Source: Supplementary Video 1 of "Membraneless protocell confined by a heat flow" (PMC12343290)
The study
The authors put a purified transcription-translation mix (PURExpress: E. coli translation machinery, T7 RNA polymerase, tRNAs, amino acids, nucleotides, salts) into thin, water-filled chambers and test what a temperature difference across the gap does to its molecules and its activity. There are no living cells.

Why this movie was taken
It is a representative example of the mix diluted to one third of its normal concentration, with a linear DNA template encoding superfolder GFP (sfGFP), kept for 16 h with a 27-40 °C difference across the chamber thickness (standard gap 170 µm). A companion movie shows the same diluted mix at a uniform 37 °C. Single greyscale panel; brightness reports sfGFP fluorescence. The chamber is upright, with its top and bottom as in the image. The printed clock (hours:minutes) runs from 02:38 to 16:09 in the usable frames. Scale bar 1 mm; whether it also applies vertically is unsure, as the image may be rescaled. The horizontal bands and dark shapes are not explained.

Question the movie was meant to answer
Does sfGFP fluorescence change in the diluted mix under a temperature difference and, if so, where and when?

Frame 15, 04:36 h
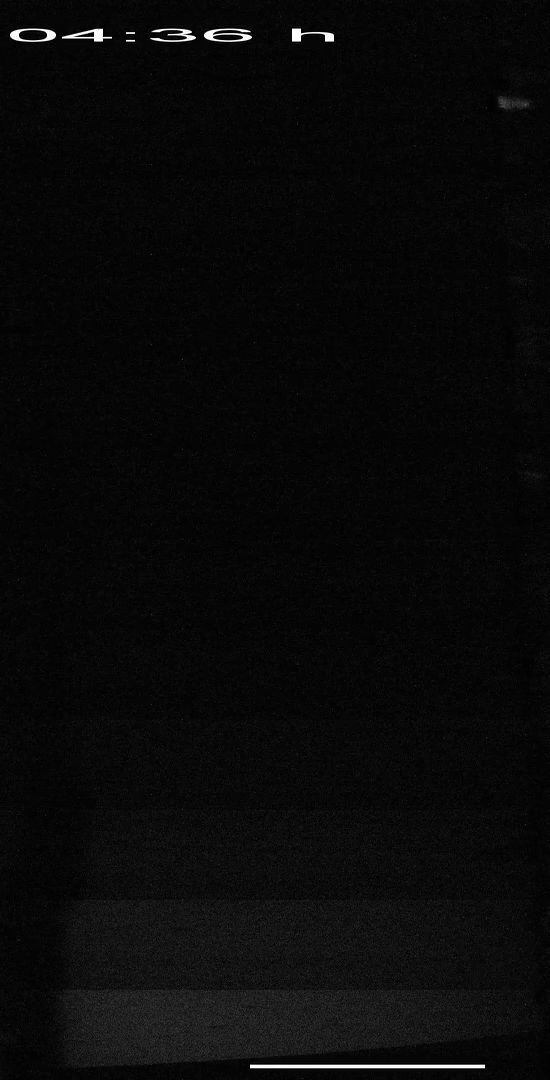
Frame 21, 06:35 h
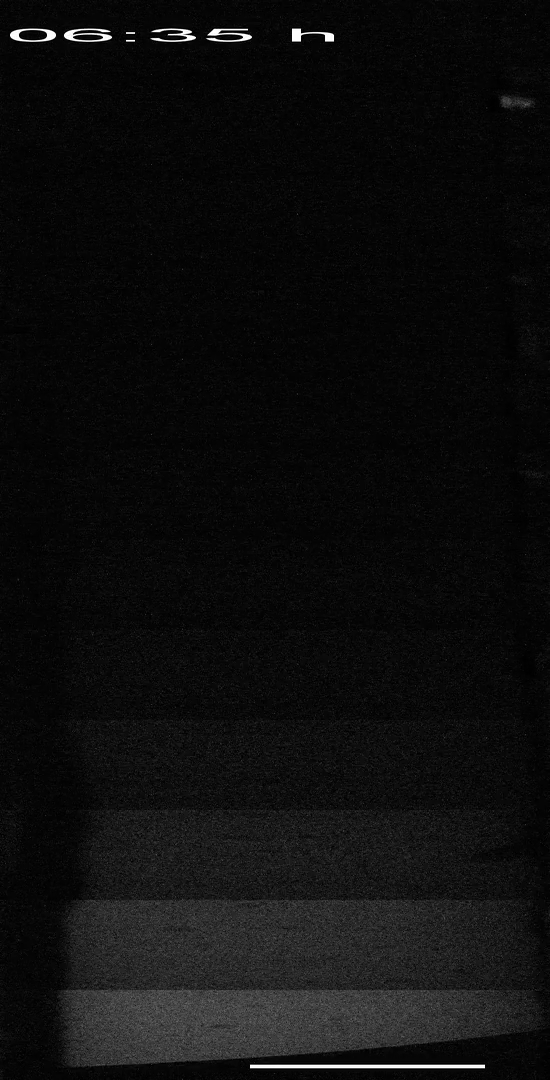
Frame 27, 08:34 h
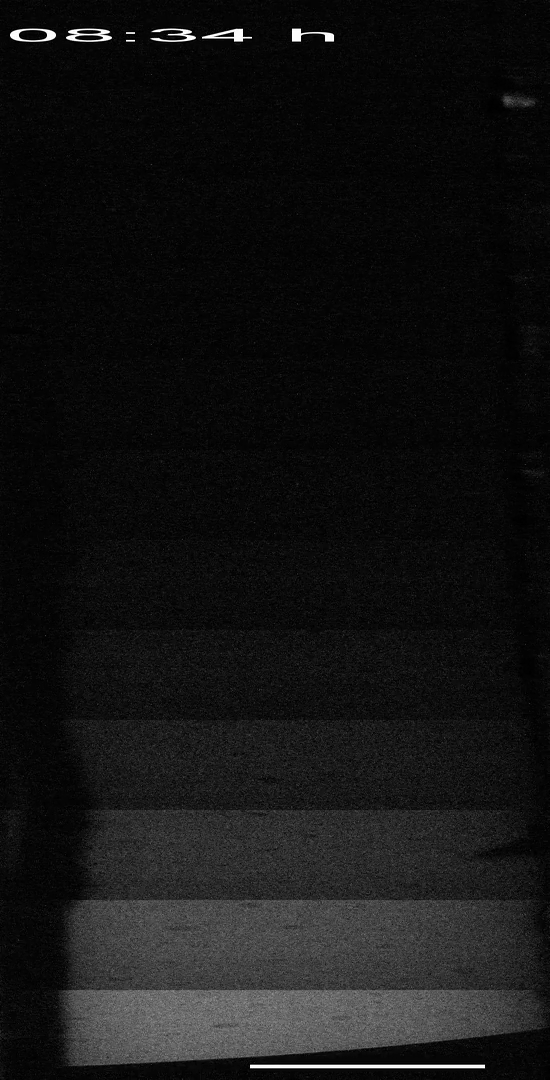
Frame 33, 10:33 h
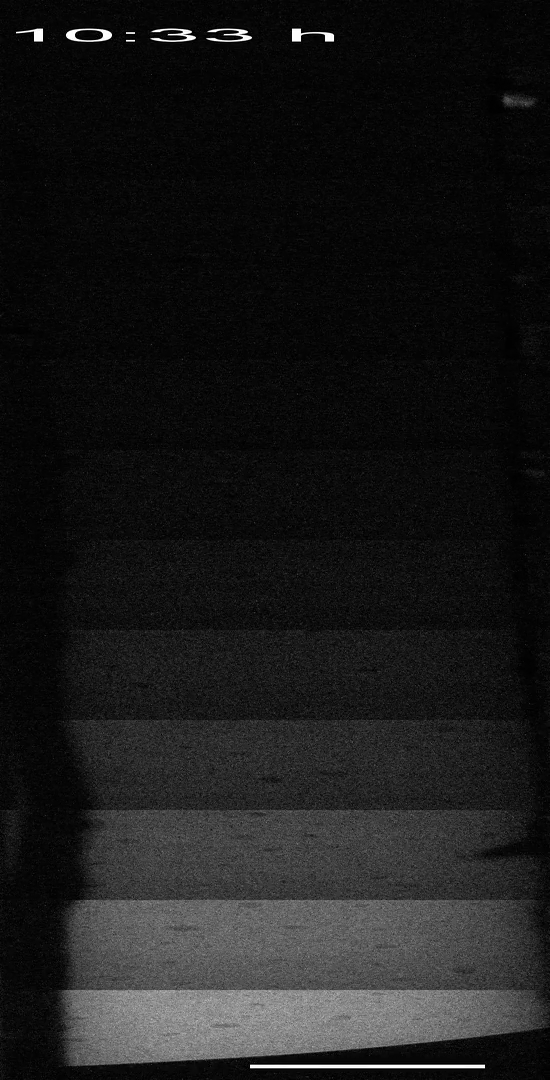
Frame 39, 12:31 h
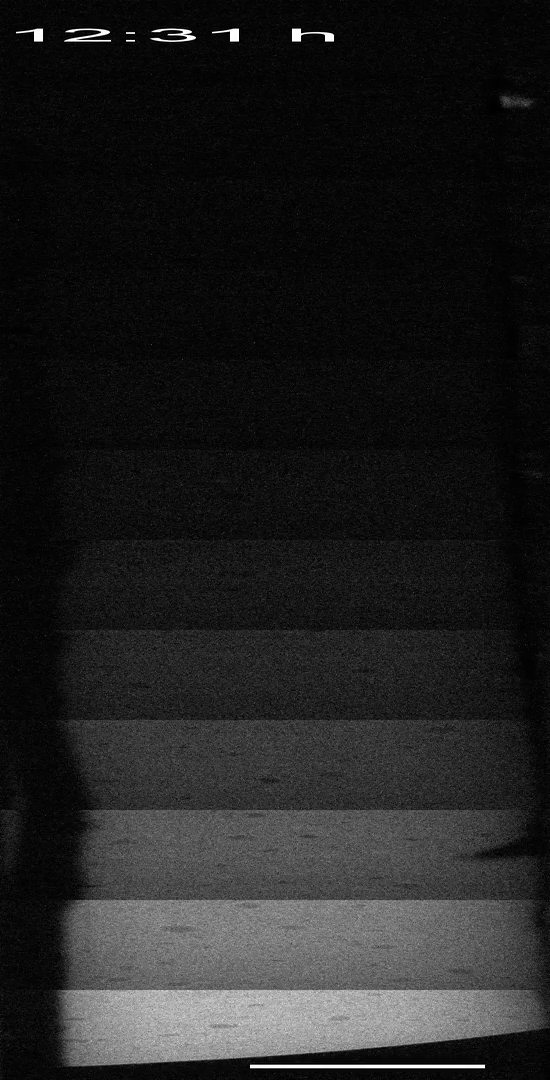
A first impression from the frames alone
Image is probably strongly squeezed vertically, so mid-height sfGFP lies too far from the floor to get there by diffusion alone. Seen: the printed clock characters are very wide and flat, and nearly all dark specks are horizontal ellipses, by eye about four to five times wider than tall. Both fit one vertical compression; lettering added later could mislead, but the specks are independent of it. Inference: the 1 mm bar then holds only horizontally. The visible chamber would be roughly 20 mm tall, and mid-height would lie many millimetres from the floor. Established: a free protein the size of GFP diffuses only a few millimetres in 14 h, because spread grows with the square root of time. Signal around and above mid-height then needs transport enhanced by convection (shear dispersion), sfGFP made higher up, or both. This weakens simple upward diffusion in the earlier notes and makes local synthesis, or stirring that also moves the machinery, more important.

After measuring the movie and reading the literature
Squashed movie hides convection-carried glow up the chamber
The movie is squashed about five-fold vertically and probably skips parts of a 35 mm chamber, so green protein at mid-height lies about 17 mm above the floor: too far for unaided diffusion, but within reach of the slow heat-driven circulation, which probably carries it there from below.

What cannot be settled comes first: nobody here can load purified sfGFP at the floor, and the movie by itself does not tell carried protein from locally made protein. A model with free synthesis at every height and only molecular diffusion fits it best (rms 0.29, against 0.72-0.82 for theory dispersion).

The picture is squeezed, as the reader suspected. All 22 fitted specks are flat, about five-fold; clock glyphs and camera shape agree. The control movie is flattened too, by a somewhat larger, unexplained ratio. The paper gives a 35 mm column and, in a sister run, twelve positions. Frames about 1.75 mm tall would then leave gaps; brightness within five bands supports this (0.56, 0.45-0.65), with wide scatter. Mid-height is therefore probably about 17 mm above the floor.

sfGFP appears at the floor at 2.3 h and is above threshold in 11 of 12 bands by the end; none of 12 control bands rises. If the bar held vertically, ordinary diffusion would do. At the real scale it fails, even fed from the third or fourth band.

The reader then proposed stirring, local synthesis, or both. Warm fluid rises and cold fluid sinks at about 10 um/s; molecules crossing between the streams are spread vertically. Standard theory with the paper's values predicts an effective diffusivity of 2400-3130 um2/s; fits above the lowest bands give 2700-3300, if the inferred spacing holds. The same term sits in an earlier chamber paper's formula.

A source only in the bottom field is too slow for the bands just above it. With theory transport, 94-98% of synthesis falls in the lowest four bands. Composition data point the same way: at 16 h the middle third holds less DNA, magnesium and phosphate than an already inactive mix, though nearly as much protein (S9, n=3); its DNA fades within an hour or two (S12). Yet sfGFP is there (S4, S10B). So synthesis near the floor plus convective spreading is the likelier account, about 75%; substantial middle-third synthesis remains possible.

The paper plots this profile (S11A) and its model contains the physics. I did not find the squeeze, the gaps, or a statement whether upper sfGFP is made or carried there. S11A's 'Expression' bracket is safest read as presence of product. This is known transport physics in a new setting: useful for reading the movie, modest as a finding.

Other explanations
1) Plain diffusion from the floor: excluded at 2.917 or 1.75 mm pitch; it would fit only if the bar held vertically (0.383 mm pitch: K 35-91 um2/s). <2%.
2) Synthesis at all lit heights with molecular diffusion only: a fixed exponential source fits worse (best rms 2.5-2.9 against 1.3-1.9), but a free, moving source fits best of all (0.29), with 27% of synthesis above band 3. Not excluded by the movie. Disfavoured because convection is a designed part of the setup (Fig. 1) and the middle third is depleted below an inactive mix (S9; S12). About 8%.
3) Both, with substantial synthesis in the middle third: not excluded; protein there is only slightly depleted (about 0.8) and the lower edge of that third is richer than its average. About 13%.
4) Display artefact (gamma, stray light, background drift): may shape the top bands; about 4%.
5) Truly flat specks: unlikely, as glyphs, camera shape and column height agree; the higher ratio in the control is unexplained.

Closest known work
PMC12343290 (source, opened): nearest; plots the same profile (S11A) and its model has the needed physics, applied, in what I read, to downward accumulation and retention.
PMC5711904 (opened by passages; pH gradients from heat flow in similar chambers): kappa=(q/120)/(1+q^2/10080); the q^2 term is algebraically my dispersion enhancement (inference). Small ions, no local protein source.
PMC12325451 (opened by passages): thermogravitational columns, cites Furry, Jones and Onsager 1939; no biochemistry.
PMC11842809: search result only, not opened.
Left as new: the true scale of this movie, and a quantitative split between where sfGFP is made and where it is seen.

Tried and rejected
Bands printed upside-down: wrong slope sign and floor edge misplaced. Contiguous 1.75 mm fields: disfavoured, not excluded. Wall outline across seams: inconclusive. Speck bounding boxes: too noisy (median 3.3-3.75), replaced by Gaussian fits. Dispersion without Soret drift: rms 7.9 against 1.7-2.5. An early theory run kept D=56 while lowering viscosity and flattered the fit; a check scales both. My first dismissal of local synthesis used only fixed exponential sources; the free-source test showed that the movie cannot dismiss it, and I lowered the probability. Per-band fits above band 5 drift to K=3322, v=0.37. No measured aqueous GFP diffusion value found.

